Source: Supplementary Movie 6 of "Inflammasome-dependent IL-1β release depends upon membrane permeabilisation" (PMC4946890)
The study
The authors activate inflammasomes in mouse macrophages, follow IL-1β release and the state of the plasma membrane, and test what punicalagin, a plant polyphenol, does to these.

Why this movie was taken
It is one of a pair (Movies 6 and 7) following the plasma membrane of live mouse bone marrow-derived macrophages primed with LPS (1 µg/ml, 4 h). Cells were labelled for 30 min with cholera toxin B-Alexa Fluor 647, which the authors use to mark cholesterol-rich rafts. One movie of the pair should be the untreated (vehicle) control and the other has punicalagin (25 µM) added during filming. From the order, this is probably the vehicle movie, but neither caption nor frames confirm it. Single panel, fluorescence microscope, inverted greyscale: darker means more label. The printed clock runs from 00:00 to 64:30, read as min:s; 130 frames, so about 30 s apart. The length of the black scale bar is not stated for this movie.

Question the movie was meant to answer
How does the cholera toxin B signal at the plasma membrane behave over time, and does it differ between vehicle and punicalagin?

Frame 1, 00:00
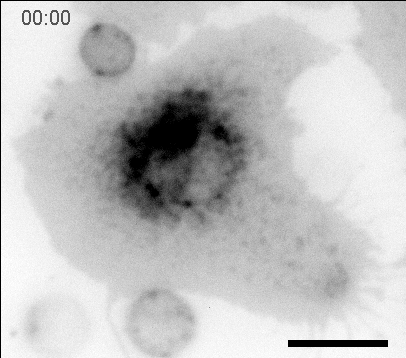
This bone marrow-derived macrophage, primed with LPS, lies flat and well spread, its plasma membrane labelled by cholera toxin B. The toxin subunit's five binding sites grip the ganglioside GM1, a lipid enriched in cholesterol-rich rafts, so the signal follows GM1 and reports rafts only indirectly. LPS acting through TLR4 makes macrophages build pro-IL-1β and NLRP3, but priming alone normally triggers little release; a second signal must activate caspase-1, and IL-1β then crosses a plasma membrane that often becomes permeable. The movie asks whether surface GM1 stays put, clusters or is internalised, and whether punicalagin changes that.

Much of the label already appears to be inside the cell. It is densest in a cap beside the paler, probably nuclear, region and continues around it as clumps, as expected if GM1-bound toxin was endocytosed during the 30 min labelling and carried to recycling endosomes and the Golgi; cell thickness may add to this in widefield. The thin periphery carries weak, fairly even label, with faint puncta toward one end, where fine processes, filopodia or retraction fibres, reach outward. The cell looks intact, without obvious large blebs. The round labelled bodies nearby could be loosely attached cells or detached membrane vesicles.

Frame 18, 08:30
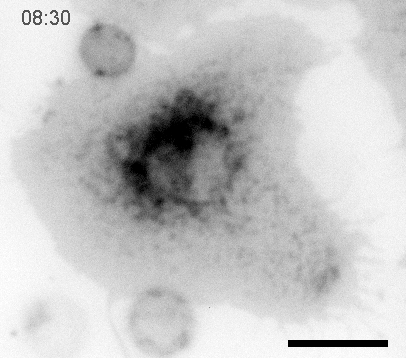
The macrophage is rearranging its internal pool of GM1-bound toxin while its surface label stays fairly even. The perinuclear cap thins steadily from the first minutes, becoming a clumpy crescent hugging the probable nucleus, while puncta in the surrounding cytoplasm become easier to see. Its endosomes or Golgi elements are probably being moved and remodelled along microtubules, with some label perhaps recycling outward. Bleaching or a focus shift could also shrink the cap, though the neighbouring round bodies do not fade to match, and individual vesicles cannot be followed at this spacing.

A small label-rimmed, pale-centred structure beside the cap, seen at 05:30 and again at 08:30, may be a large endosome or macropinosome, or just a gap between vesicles. At the punctate end, the cell margin draws back by about a tenth of the scale bar, leaving fine strands that fit retraction fibres, and label gathers behind it as a loose patch. This is ordinary motility in an intact cell, without blebbing or obvious surface patches of GM1.

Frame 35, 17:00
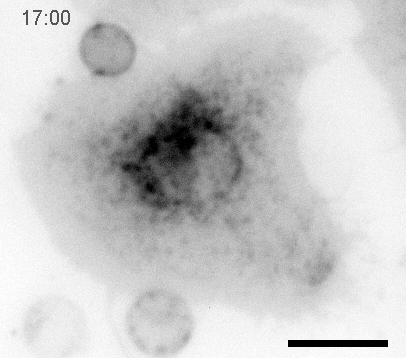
The macrophage keeps reorganising its internal store of GM1-bound toxin without a visible change in how the surface label is distributed. The perinuclear crescent loosens gradually: by 17:00 its continuous dense band has become separate clumps, and the densest part remains in the notch beside the probable nucleus. This fits a Golgi and recycling-endosome cluster whose elements are being moved and exchanging membrane, though a net outward flow of label cannot be shown.

A thin arc of label becomes clearer along the opposite side of the nucleus at 15:30 to 17:00. It may be endosomes pressed against the nucleus, or the nuclear envelope itself if some toxin has reached the ER, as known in other cells.

The punctate end keeps retracting, by nearly another tenth of the scale bar, and the patch of label behind it draws into a compact streak. The fine strands and peripheral puncta blur late while one neighbouring round body gains a crisper rim, so focus has probably moved upward; that blurring does not show membrane loss. The cell stays spread, without obvious blebbing.

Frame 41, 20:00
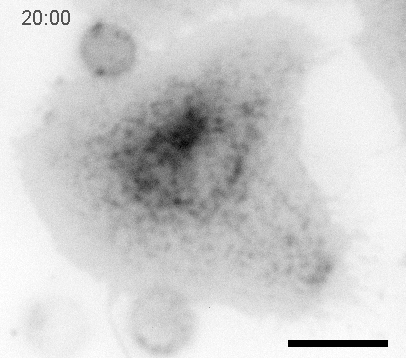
The macrophage holds its GM1-bound toxin in a layered arrangement, and this interval mostly exposes a different layer. Until 19:00 the perinuclear store stays put, and its clumps look like a continuous crescent again at 18:30, so the loosening described at 17:00 may have been partly a focus effect. Between 19:00 and 19:30 the crescent abruptly gives way to scattered puncta while the neighbouring round bodies blur and the margin's fine strands sharpen: focus dropped toward the substrate, so this is not evidence of a burst of dispersal.

The lower plane shows many discrete puncta around and apparently beneath the nucleus, extending to the punctate end. They are probably early or recycling endosomes near the base, though some could be GM1-rich spots on the ventral membrane. The densest store stays beside the nucleus, blurred as if lying higher, which fits a juxtanuclear Golgi and recycling compartment. The cell remains spread, without obvious blebbing.

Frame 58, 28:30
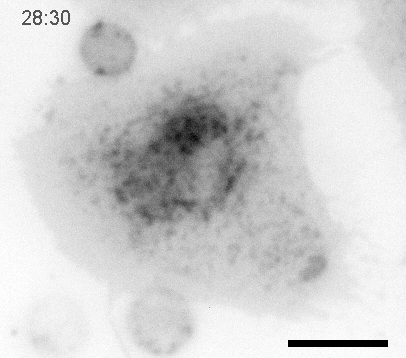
The macrophage keeps its main store of GM1-bound toxin beside the nucleus while the patch of label behind its retracting punctate end becomes a better-defined structure. This patch followed the margin inward from the start of filming and looks looser at 20:00 after the lower plane came into focus; by 23:00 to 24:00 it is a distinct oval, its rim darker than its centre, and it stays near the margin through 28:30. It could be a macropinosome or large endosome whose membrane carries GM1, clustered endosomes, or a folded patch of surface membrane gathered as the edge withdraws; widefield imaging cannot tell these apart. Its persistence argues against a passing focus effect.

Around the nucleus, the elongated dense mass becomes a rounder group of clumps by 27:00 to 28:30, consistent with remodelling of the Golgi and recycling compartment. The arc along the nucleus fades around 23:00 to 24:00 and then returns, while the margin's strands blur late, so focus probably drifted down and then up. The apparent gathering of puncta into a ring is therefore not firm evidence of inward transport. The punctate margin is still drawing back, now more slowly. The broad surface label stays fairly even and the cell remains spread.

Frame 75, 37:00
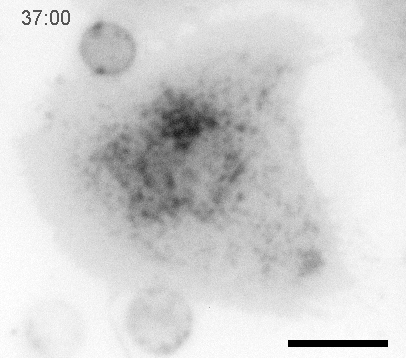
The macrophage draws its juxtanuclear store of GM1-bound toxin into a tighter cluster, while the compact structure at the punctate end loses its form. The rounded group of clumps beside the nucleus narrows to a dense knot by 33:00 to 34:00 and persists, slightly paler, to 37:00. This fits Golgi and recycling-endosome membranes held near the microtubule-organising centre, probably by dynein. From 30:00 to 34:00, puncta form a loose line from this knot toward a neighbouring process, suggesting a microtubule track, though direction of travel cannot be read.

The oval is still distinct at 30:00, then becomes an irregular, paler patch by 37:00. A macropinosome or large endosome may have shrunk or tubulated, or a cluster of endosomes loosened. Late softening of the margin's strands, as a neighbouring round body's rim sharpens, suggests focus rose and may exaggerate the loss, but the shape changes earlier. The surface label remains broadly even and the cell stays spread, with no obvious blebbing.

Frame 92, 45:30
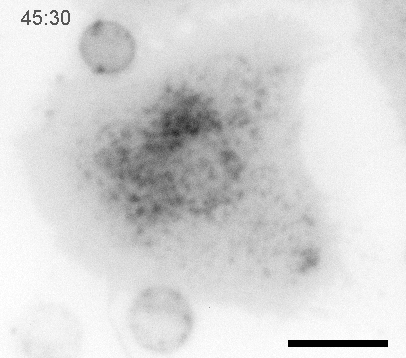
The macrophage keeps its juxtanuclear store of GM1-bound toxin in place while the vesicles around it continue to regroup. The dense knot holds until about 44:00, then looks paler and more granular by 45:30. Its endosomes or Golgi elements may be spreading slightly, but bleaching or defocus could do the same. Beside the nucleus, a rounded cluster is clearest at 40:00 to 41:00 and then loosens, while on the opposite flank a small ring-like group appears by 42:30 and is still partly visible at 45:30. These are probably endosomes briefly gathering, or larger endosomes with labelled rims.

The punctate margin stops retreating by about 42:00, having withdrawn about a third of the scale bar since 00:00. The patch behind it survives and looks more compact by 45:30, so the loss of form described at 37:00 was not the start of its disappearance. Weaker puncta between it and the nucleus fade as a neighbouring round body's rim sharpens, so rising focus may explain that. The surface label stays broadly even, and the cell remains spread without obvious blebbing.

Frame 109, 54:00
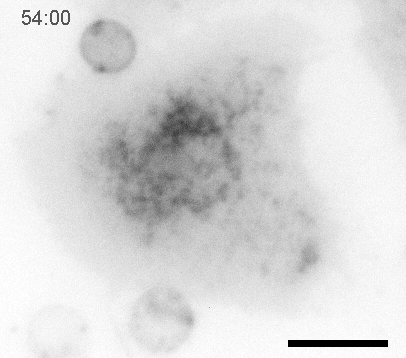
The macrophage keeps its GM1-bound toxin store packed against the nucleus, and the membranes holding it now trace more of the nuclear border. The dense knot persists to 54:00, its inner edge becoming sharper, so the paler look at 45:30 was not the start of lasting dispersal. This stability fits a Golgi and recycling-endosome cluster anchored near the microtubule-organising centre.

On the opposite flank, the small ring-like group becomes a lumpy arc reaching toward the knot by 50:00 to 52:30. Its clumps suggest endosomes or Golgi elements pressed against the nucleus more than an evenly labelled nuclear envelope. Puncta at the far side of the nucleus form darker clumps around 48:30 to 51:00, then look paler and netlike by 54:00. Peripheral puncta blur at the same time, so rising focus probably explains part of this.

The compact patch near the margin persists, the surface label stays broadly even, and the cell shows no obvious blebbing.

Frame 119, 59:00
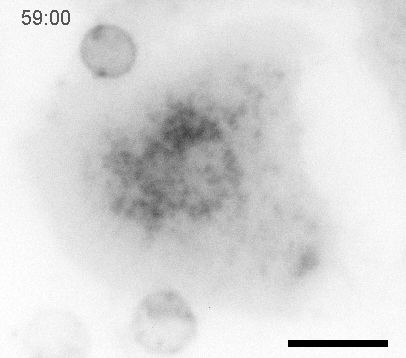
The macrophage keeps its main GM1-bound toxin store docked beside the nucleus, while the vesicles around it shift only modestly. The knot holds its place and density to 59:00, again fitting a Golgi and recycling-endosome cluster anchored near the microtubule-organising centre. The clumps on the far side of the nucleus keep nearly the same label relative to the knot, so there is no sign of endosomes accumulating there; they look smoother and more joined to the knot by 59:00, as stacked layers would when slightly out of focus.

On the opposite flank, the lumpy arc narrows to a thin line around 56:30 to 57:30, then looks clumpy again by 58:30 to 59:00. The whole field, neighbours included, jumps sideways between 58:00 and 58:30, as if the dish was touched or the stage moved, so this last change may be a small focus change and not vesicles shifting along the nuclear border.

The patch near the margin persists, softer and paler, as nearby puncta blur; defocus or bleaching could explain this. The surface label remains broadly even, without obvious new GM1 patches or blebs.

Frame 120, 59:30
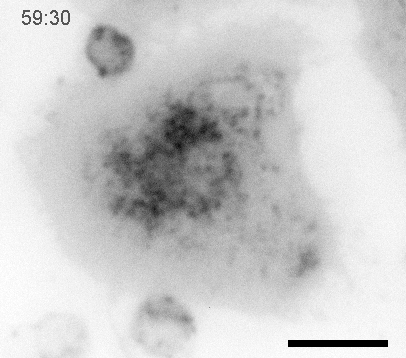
The macrophage and its neighbours meet an abrupt change in these 30 seconds. The round body beside the cell loses about an eighth of its radius and its smooth outline becomes dented. The focus drop at 19:30 left its radius unchanged, so this is probably real shrinkage, as when water leaves a cell in hypertonic medium; mechanical deformation is also possible. Coming a minute after the field jumped, it suggests that something was added or the medium was disturbed, though no label says so. In the companion punicalagin movie a similar round body shrinks just as quickly when the drug label appears.

All the label becomes about 1.3 to 1.7 times stronger, in the neighbouring cell too, so this is not new uptake or raft clustering. A shared change in illumination, optics or focus is more likely.

The macrophage's toxin stores stay in place: the juxtanuclear knot and the band along the nucleus resolve into closely packed clumps, fitting a Golgi and recycling-endosome cluster, and the patch near the margin regains contrast. Beyond the knot, a thin curved line borders a paler area. It could be a tubular endosome, aligned vesicles, a membrane fold or a vacuole edge. The cell remains spread, without clear blebs.

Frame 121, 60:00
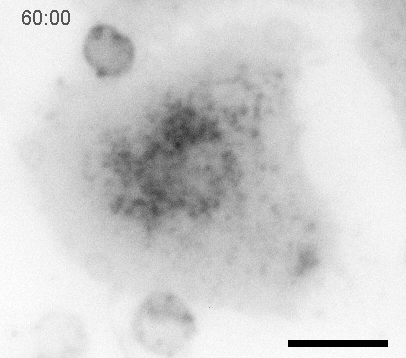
The macrophage is starting to bleb. At least three pale, thin-rimmed domes can now be made out around its margin, each with a radius of roughly a tenth to a seventh of the scale bar, where none was clear at 59:00. Blebs arise when plasma membrane comes off the actin cortex and cytoplasm pushes it outward. Coming within a minute of the round body's collapse, they probably answer the same disturbance, by a change in cell volume or cortical tension. Their weak, even rims suggest ordinary GM1-bearing membrane, with no sign of gathered rafts.

The round body has already regained some of its lost radius. Its wider outline fits partial volume recovery better than a rise in focus, because the macrophage's peripheral puncta are no less sharp.

Inside the cell, the juxtanuclear knot, the clumps along both flanks of the nucleus and the patch near the margin keep their positions, so the internal GM1-bound toxin is not redistributed as the surface lifts. All the label looks paler, in the neighbouring cell too, so this is a shared change more than toxin leaving the macrophage. The curved line beyond the knot survives, fainter, with the same course, which favours a real tubule, fold or vacuole edge over a chance alignment of moving vesicles.

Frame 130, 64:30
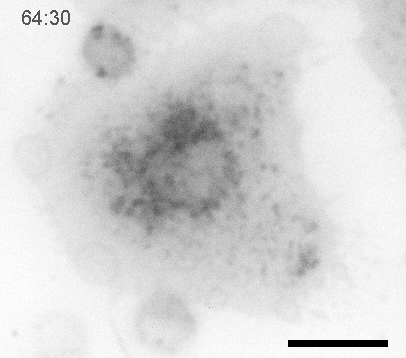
The macrophage's blebs keep growing while its vesicles stop moving. The domes around its margin widen slowly to 64:30, two of them about doubling in diameter, and none retracts. Ordinary blebs stop expanding after 10 to 30 seconds and are pulled back within 1 to 2 minutes as a new cortex forms (PMC4632591), so here the cortex is probably not being rebuilt. Their weak, even rims show no raft clustering.

Focus drops at 60:30, sharpening the puncta, and from then on these keep almost exactly the same positions for four minutes, although equally sharp puncta rearranged clearly over such intervals before. Their motor transport or the cytoplasm around them has apparently stalled, through loss of ATP, crosslinking or dying. Light damage could contribute, but the sudden shrinkage of the neighbouring round body at 59:30, still only partly reversed, suggests a change in the medium, possibly an unlabelled addition. In the companion movie, vesicles also stop soon after punicalagin is added, so that drug is one candidate; a fixative is another.

The many small domes differ from the single large balloon that a macrophage becomes after ATP in a sister movie. Membrane leakage is not reported here. The juxtanuclear store holds its place, and surface GM1 stays broadly even.

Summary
The LPS-primed macrophage carries GM1-bound cholera toxin B on its surface and in a large internal pool, already present at 00:00. Endocytosis during labelling probably delivered this pool to recycling endosomes and the Golgi. The perinuclear cap thins steadily and becomes clumpy. Puncta appear abruptly around 19:30, mostly because focus dropped. The punctate end retracts by about a third of the scale bar, stopping by about 42:00. A patch of label follows it inward from the start, is a distinct oval by 23:00 to 24:00 and persists, changing shape, to the end. By 33:00 to 34:00 the juxtanuclear store has tightened into a knot, probably anchored near the microtubule-organising centre, which holds its place to 64:30 while clumps around the nucleus regroup.

The last minutes are different. The field jumps at 58:30; at 59:30 a neighbouring round body abruptly shrinks and dents, and all the label brightens. Thin-rimmed domes that look like blebs are visible from 60:00 and widen without retracting to 64:30. From 60:30 the vesicles stop moving. The medium was probably disturbed or something was added, but no label says so. Whether the membrane is leaky is unknown.

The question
The movie answers this partly. On this one cell, the surface toxin stays diffuse for nearly an hour, without obvious new large GM1 patches (00:00, 20:00, 45:30), and the late domes have weak, even rims. Surface and internal label fade by similar fractions, roughly two-fifths by 59:00, so bleaching, focus and loss of label cannot be separated. Slow endocytosis cannot be excluded, and rafts below optical resolution would be invisible.

The companion movie carries a punicalagin label from 07:00, which supports this one being the vehicle control at least until 59:00. There, surface signal falls by nearly half between 06:30 and 10:00, but internal label and a nearby round body fall by comparable fractions, so this is not a loss specific to surface rafts. No large surface patches appear, and the clearest response is that vesicles stop moving within about two minutes, whereas here they move for an hour. With one cell per condition, and an unexplained change near the end here, the comparison is only suggestive.

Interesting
1. Abrupt shrinkage of a round body, blebbing and stalled vesicles (59:30 to 64:30). The events are clear, their cause is not. A similar round body in the companion movie loses about a fifth of its radius when the punicalagin label appears, and vesicles there also stall, but no domes are obvious. An unlabelled addition of drug, fixative or hypertonic medium is my best guess; light damage or early lytic death remain possible. Test with the recording log, separate vehicle, osmotic and punicalagin additions, propidium iodide, an actin reporter and unilluminated controls.

2. Lasting label patches on round bodies. Two dark spots persist at the margin of one from 00:00 to 64:30, and another becomes increasingly half dark, clearly so from about 47:00. These could be GM1-rich membrane domains, attached vesicles or overlap with cell membrane. The patches are clear; their identity is a guess. Test with confocal stacks, a liquid-disordered-phase dye and cholesterol depletion.

3. The compact structure behind the retracting margin. It might be a macropinosome, an endosome cluster or surface membrane folded as the edge withdraws. Its persistence is fairly certain, its nature is not. Test with fluid-phase dextran, Rab5 and Rab11 reporters, and an extracellular quencher to separate surface from internal label.

